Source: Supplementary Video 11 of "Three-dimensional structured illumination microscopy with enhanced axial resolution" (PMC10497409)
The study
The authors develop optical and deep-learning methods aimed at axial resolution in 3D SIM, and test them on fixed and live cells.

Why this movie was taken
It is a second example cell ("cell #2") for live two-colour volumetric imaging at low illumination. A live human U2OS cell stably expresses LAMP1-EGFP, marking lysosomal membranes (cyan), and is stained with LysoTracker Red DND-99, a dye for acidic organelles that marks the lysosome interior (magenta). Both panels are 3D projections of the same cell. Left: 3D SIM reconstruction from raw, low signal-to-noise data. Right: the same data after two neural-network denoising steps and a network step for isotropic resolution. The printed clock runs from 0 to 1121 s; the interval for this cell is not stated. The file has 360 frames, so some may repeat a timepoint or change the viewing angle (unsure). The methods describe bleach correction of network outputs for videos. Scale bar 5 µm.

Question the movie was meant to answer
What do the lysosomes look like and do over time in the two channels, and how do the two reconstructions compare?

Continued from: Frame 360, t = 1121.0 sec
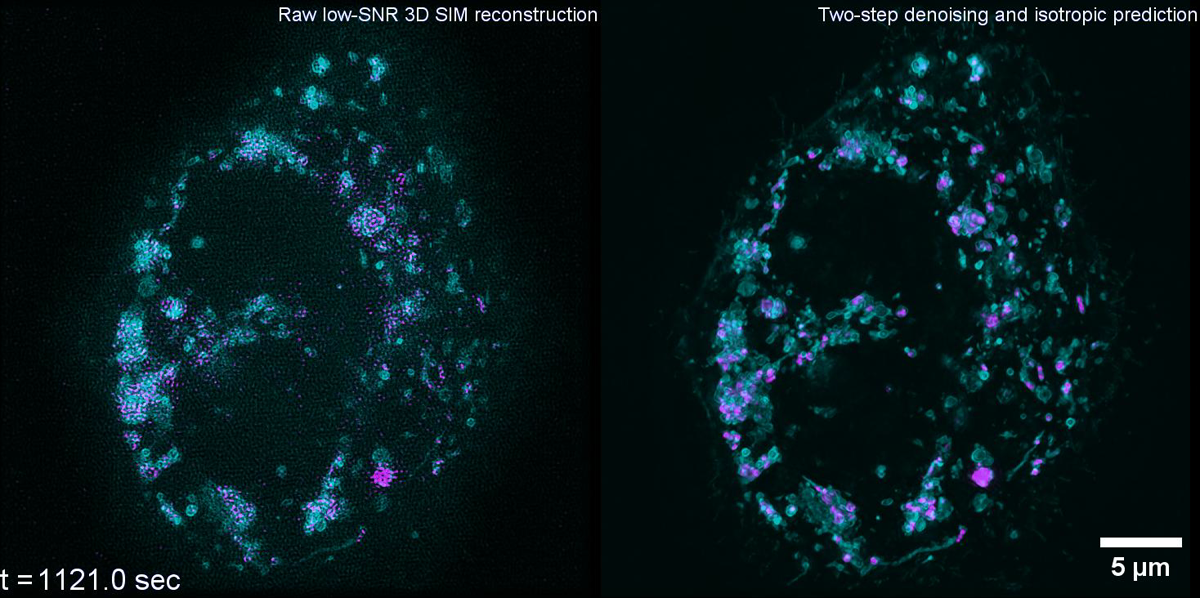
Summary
This U2OS cell keeps most of its lysosomes and late endosomes in tethered groups around the probable nucleus, while a smaller fraction moves or is drawn into tubules, probably by motors on microtubules. From 0 to 1121 s, the rim clusters and the file crossing the nuclear area hold their places; apparent narrowing and swapped flanks come from one full turn of the view. A spot-tipped LAMP1 tubule grows from the lower cluster, from about 2 to 5 µm by 76 s, and bends into an arc. It lengthens further by 342 s, loses its upper stretch at 551–589 s, and is last seen at 1121 s with a dye-filled rod at its end. A second tubule leaves the upper rim cluster and joins the next one down (190–228 s), where a strand remains to the end. Dye-filled rods run roughly 7 µm (38–95 s) and 3.5 µm (285–323 s), then stop. Other tubules vanish within about a minute.

Of the three large LysoTracker-packed bodies at 0 s, the upper fades from about 399 s and the middle fades mainly after 500 s, while the lowest stays large and bright. The late rosette is a separate cluster present from the start.

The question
The movie answers it partly. The lysosomes appear as LAMP1-bounded rings, clusters and tubules with unequal LysoTracker filling (0, 608 s). They mostly stay anchored while some tubulate and move; fusion, fission and pH change are not established, because of overlap, turning, 19 s sampling and bleach correction. The comparison is clearer by eye. Tilted, the raw rings smear together in depth, while the processed view separates them (171 s). By 1121 s raw LysoTracker breaks into speckle, yet the processed view shows discrete bodies. Without a high-signal reference, the movie cannot prove that the finest restored detail is correct, especially late LysoTracker detail.

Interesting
First, the large dye-packed bodies had different fates. The upper lost about 40% of its processed LysoTracker peak between 361 and 513 s while the lowest lost about 6%; the raw view shows the loss later but to a similar level by 551 s. Deacidification, damage or content dispersal could cause this; uniform bleaching fits poorly. I am fairly sure of the change, unsure of the cause. A ratiometric pH probe with galectin-3 as a damage reporter, compared with unilluminated cells, would test this.

Second, the lower arc probably lasts the whole 19 minutes, while a neighbouring tubule lasts about a minute. Its retraction leaves a dye-filled rod as its end. In other cells lysosomal tubules depend on microtubules and the kinesin StARD9 (PMC10203878); a stable microtubule may hold this one. I am fairly confident it is one structure, less so across the edge-on views. A microtubule label, nocodazole and photobleaching within the tubule would test track dependence and membrane continuity.

Third, a dye-poor LAMP1 ring over the nuclear area at 0 s keeps its level and depth through the turn and is still parked there, though hazier, at 1121 s. It may be a poorly acidified compartment tethered beside the nucleus. Its identity is now likely; its nature is unknown. A nuclear stain, a V-ATPase label, a cathepsin activity probe and fixed-view imaging would help.

